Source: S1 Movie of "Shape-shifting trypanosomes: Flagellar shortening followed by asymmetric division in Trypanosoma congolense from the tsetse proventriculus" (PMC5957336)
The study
The authors dissect the proventriculus (the valve between foregut and midgut) from infected tsetse flies, release the trypanosomes into culture medium over glass coverslips, and follow how these cells behave and develop in vitro. In the fly, proventricular cells go on to the mouthparts.

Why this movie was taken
It is part of the basic description of proventricular cells in culture. It shows one live cell in a single panel. The DNA dye Hoechst 33258 (blue) labels the nucleus and the kinetoplast, a small, compact package of mitochondrial DNA linked to the base of the flagellum. The first frame shows the cell in transmitted light without visible blue signal; the last shows the blue signal on a darker view of the cell. In trypomastigotes the kinetoplast lies posterior to the nucleus; in epimastigotes it is typically anterior or beside it. Strain, time in culture, frame interval and scale are not stated for this movie; 16 frames.

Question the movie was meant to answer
How does the cell relate to the glass and move, and where do the nucleus and kinetoplast lie along its body?

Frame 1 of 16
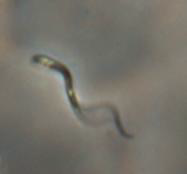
This is a single proventricular trypanosome, a long, slender cell whose shape is held by a corset of microtubules under its membrane. In trypanosomes generally, one flagellum arises beside the kinetoplast, runs along the body attached to its surface, and drives swimming with waves that usually start at the anterior tip, so the cell is pulled flagellum first. *T. congolense* can also anchor by its flagellum, as it does in the fly's mouthparts. The movie asks whether this cell holds the glass or moves freely over it, and whether its kinetoplast lies behind the nucleus, as in a trypomastigote, or in front or beside it, as in an epimastigote.

The cell is bent into a wave along its length. Its thick, blunt end is probably posterior and the thin, tapered end probably anterior, carrying the flagellum. Between the sharper thick half and the distal tip, the cell shows two faint, diverging outlines. Most likely this stretch is beating and was caught in two positions, though flagellum and body separating there could look similar. Attachment cannot be judged from one frame. The two bright patches in the body are refractile in transmitted light and cannot be taken as nucleus or kinetoplast until the Hoechst signal appears.

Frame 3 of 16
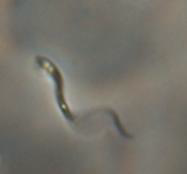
The cell is beating hard, but its tapered, probably anterior end holds its place. Over these three frames the thin distal stretch and its tip barely shift, while the thick body swings sideways through its mid-region and the blunt end sweeps fast enough to appear doubled in the middle frame. A freely swimming trypanosome would be expected to carry its tip along, so this fits a cell tethered to the glass through the anterior flagellum, with the beat's force moving the body instead. Three frames of unknown spacing cannot rule out a brief pause.

The stretch between body and tip stays faint with two diverging outlines, now wider apart. That favours a continuing beat faster than the exposure, with the slack segment flexing between anchored tip and moving body, although flagellum separating from body is still possible. The refractile patches ride along in the same order, so they lie within the cell, but their identity awaits Hoechst.

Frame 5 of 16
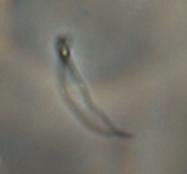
The cell stays tethered at its tapered end while its beat folds and swings everything else. The tip keeps its place through a deep S-bend and the more extended arc that follows, while the blunt end is carried to a new position. This strengthens the case for anchorage to the glass, probably through the anterior flagellum. I would narrow the earlier reading: the thin stretch behind the tip also reorients, so the hold is probably confined to the tip, which acts as a pivot.

The doubled outline now runs from the refractile posterior region almost to the tip. Its two strands have similar thickness and rejoin at both ends, whereas the body was largely single through its middle one frame earlier. That favours one flexing body caught in two positions over a detached flagellum. The sampling is too coarse to tell which way the waves travel, and Hoechst is still not visible, so the nucleus and kinetoplast remain unplaced.

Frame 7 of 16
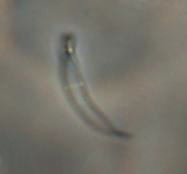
The cell keeps beating against a fixed anterior end, now rocking its body from side to side without travelling. The tip stays put, and the short dark stretch behind it stays sharp and keeps its angle, so I would soften the pivot reading: the hold may include a short length of the distal flagellum rather than a single point.

The site of greatest bending shifts. The mid-body flexes while the posterior is comparatively steady, then the blunt end and distal stretch double while the mid-body draws together, then the first pattern returns. This fits bending waves running along a tethered cell, though their direction remains unresolved.

The mid-body refractile patch now appears on both strands at matching levels, with a faint smear between them. A detached flagellum would not be expected to carry it, so this is probably one body caught at two positions within an exposure, or in blended video frames. Hoechst signal is still absent.

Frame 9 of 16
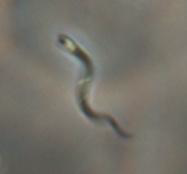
The cell is still tethered at its anterior tip, and its beat now shows as several bends along one body. It goes from a broad arc, through a tight posterior curl with the mid-body doubled, to a sinuous shape with alternating bends from blunt end to tip. The blunt end swings across while the tip keeps its place, as expected if the flagellum, attached along the body, bends the whole cell against an anchor.

In the last frame the cell is single almost throughout, with no separate strand. That further supports the doubled outline being one body caught at two positions, and argues against a detached flagellum. The stretch behind the tip has turned steeply, but the last twentieth or so of the cell keeps nearly its earlier heading and the body kinks just behind it. A point pivot would be expected to let the tip turn too, so the hold probably covers a short terminal piece of the flagellum.

The posterior refractile patch dims, then brightens and broadens, perhaps as the body rolls or changes focus. Wave direction is still unresolved, and Hoechst signal is not yet visible.

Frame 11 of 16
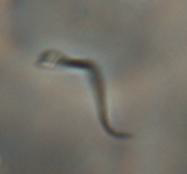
The cell is still tethered at its anterior tip, and the beat reshapes everything behind it without settling which way the waves run. A bend of the same sense lies close behind the tip at the start, slightly farther back in the next frame, and as a sharp turn in the posterior half by the end, as a tip-to-base wave would do. But the first frame already has a second bend of that sense in the posterior half, close to where the sharp turn later appears, so these could be bends from different beats. The usual forward beat of trypanosomes runs tip to base, as the flagellum's dynein motors bend its axoneme and the attached body follows (PMC4752354); this movie is compatible with that but does not show it.

The region of fastest movement changes: the mid-body smears out while both ends stay sharp, then the mid-body sharpens while the blunt end and its refractile patch double. The mid-body patch is spread within that smear, again favouring one moving body over a loose flagellum.

A forward beat would normally pull the cell along, but here the blunt end swings sideways while the tip holds. Hoechst signal remains absent.

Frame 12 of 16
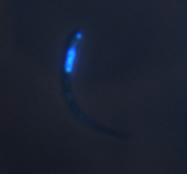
The cell's DNA layout fits a trypomastigote. With Hoechst fluorescence now visible, a compact spot, the kinetoplast, lies close to the blunt end, and a larger, brighter rod, the nucleus, lies between it and the tapered tip. The signal appears because the illumination changed, not because the DNA did. One kinetoplast and one nucleus are resolved, so there is no sign of division.

Both sit in the posterior third of the cell. As the flagellum starts beside the kinetoplast, it probably runs nearly the whole body to the tip, which suits the whole-body bending. The nucleus looks elongated, as in proventricular *T. brucei*; the compact kinetoplast argues against strong motion smear.

The tip is still in place although the sharp turn has opened into a smooth arc and the blunt end has swung across, supporting anterior tethering. The mid-body shows no distinct DNA signal, so the earlier refractile patch there is probably not the nucleus.

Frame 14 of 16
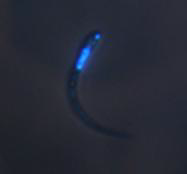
The cell swings once and then nearly settles: its tip holds while the body deepens into one smooth C-shaped bend, carrying the blunt end sideways by about a sixth of the cell's length. In the next frame the blunt end comes back slightly and the curve deepens no further. No part of the body is doubled now, so the beat has probably slowed or been caught in a slower phase. Excitation light might impair flagellar beating, but unknown frame spacing and exposure leave this open.

The kinetoplast and nucleus turn with the posterior body and keep nearly the same spacing and order, confirming the trypomastigote layout as a property of the cell rather than of one posture. The nucleus remains an almost straight rod while the mid-body takes most of the curvature. The kinetoplast lies just short of the blunt end, close to one edge of the body, a marginal position also known in bloodstream *T. congolense*.

A ring-like structure, about a tenth of the cell's length anterior to the nucleus, lacks Hoechst signal and becomes clear as the transmitted light brightens. It sits at the same fraction of the body length as the earlier mid-body refractile patch, so the two are probably one structure, possibly a vacuole or granule.

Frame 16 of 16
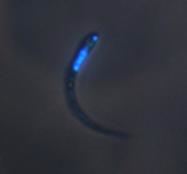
The cell has almost stopped moving: it keeps the same C-shape and only eases back slightly about its tip, so the posterior shifts by less than a body width, far less than in the earlier sweeps. These small steps continue the slight return that followed the last large swing, and no new bend appears. This supports a weakened or paused beat, although closely spaced frames would look similar. A still tip proves little while the body is this quiet, so the case for tethering rests on the tip having held through the vigorous thrashing. The adhesion itself is not resolved.

The kinetoplast keeps its place near the blunt end, at the inner edge of the curve, with the rod-shaped nucleus anterior to it at unchanged spacing. The ring-like structure also keeps its place anterior to the nucleus and remains without clear Hoechst signal.

Overall, this is probably a trypomastigote held to the glass by its anterior flagellum tip. That polarity is inferred. The flagellum is never seen separately, but it arises beside the kinetoplast and none projects beyond the blunt end, so it should run toward the tapered tip.

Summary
This proventricular *T. congolense* cell beats vigorously while its tapered, probably anterior tip stays in place. In trypanosomes generally, dynein motors bend the flagellum's axoneme, and the attached flagellum bends the body. A free cell would be pulled along, but here the body swings instead.

From frames 1 to 11, the cell passes through S-bends, arcs and tight turns while the blunt end sweeps sideways. The last twentieth or so of the cell keeps nearly the same heading while the stretch behind it turns, so the hold probably covers a short terminal piece. Doubled outlines, clear in frame 5, resolve into a single sinuous body in frame 9, so they probably show one body caught at two positions rather than a detached flagellum. The sampling is too coarse to tell which way the waves run.

At frame 12 the illumination changes and Hoechst shows a compact kinetoplast near the blunt end, then a rod-shaped nucleus. Between frames 12 and 13 the cell swings into a deeper C; it then eases back slightly and is nearly still by frame 16. The frame interval is unknown, so no rates can be given.

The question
The movie answers this partly. The cell is very probably tethered by its anterior tip, which keeps its place through the thrashing of frames 1 to 11 and the body's later swing. It rocks and bends without travelling. The glass contact is not resolved, so adhesion to the glass, and by the flagellum, is inferred. It fits other work, in which long proventricular *T. congolense* attached almost as soon as they touched a coverslip (PMC10337175).

The DNA layout is clear in frames 12 to 16: both organelles lie in the posterior third, with the kinetoplast about 3% of the cell's length from the blunt end and the nucleus at roughly 10 to 30%. This is a trypomastigote arrangement, provided the blunt end is posterior, as the taper and the absence of any flagellum projecting beyond that end suggest. Only trypomastigotes were found in the *T. congolense* proventriculus in fixed samples (PMC3384477). One cell cannot show how common this behaviour is.

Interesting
1. The nucleus is a nearly straight rod, a little under a fifth of the cell's length, and keeps its shape as the body curls. It may be shaped by the slender body, or mark a developmental stage; in the midgut, *T. congolense* nuclei become longer and thinner as the cells do (PMC3384477). The shape is clear; its cause in this cell is unknown. Nuclear length could be measured against cell width in midgut, proventricular and mouthpart cells, with nuclear-envelope and microtubule labels.

2. Movement subsides during the Hoechst frames. Excitation light, dye or a natural pause could explain it; confidence is low, because frame spacing and exposure may also have changed. High-speed imaging of stained and unstained cells, with and without excitation, would separate these.

3. Two refractile bodies keep their order along the cell. The anterior one matches the Hoechst-negative ring in front of the nucleus: both lie about 40% of the way from blunt end to tip. The posterior one lies mainly between kinetoplast and nucleus, where trypanosomes generally keep the flagellar pocket and lysosome. Vacuoles, lipid droplets or acidocalcisomes are possible. Their identity is a guess, testable with organelle dyes or electron microscopy.

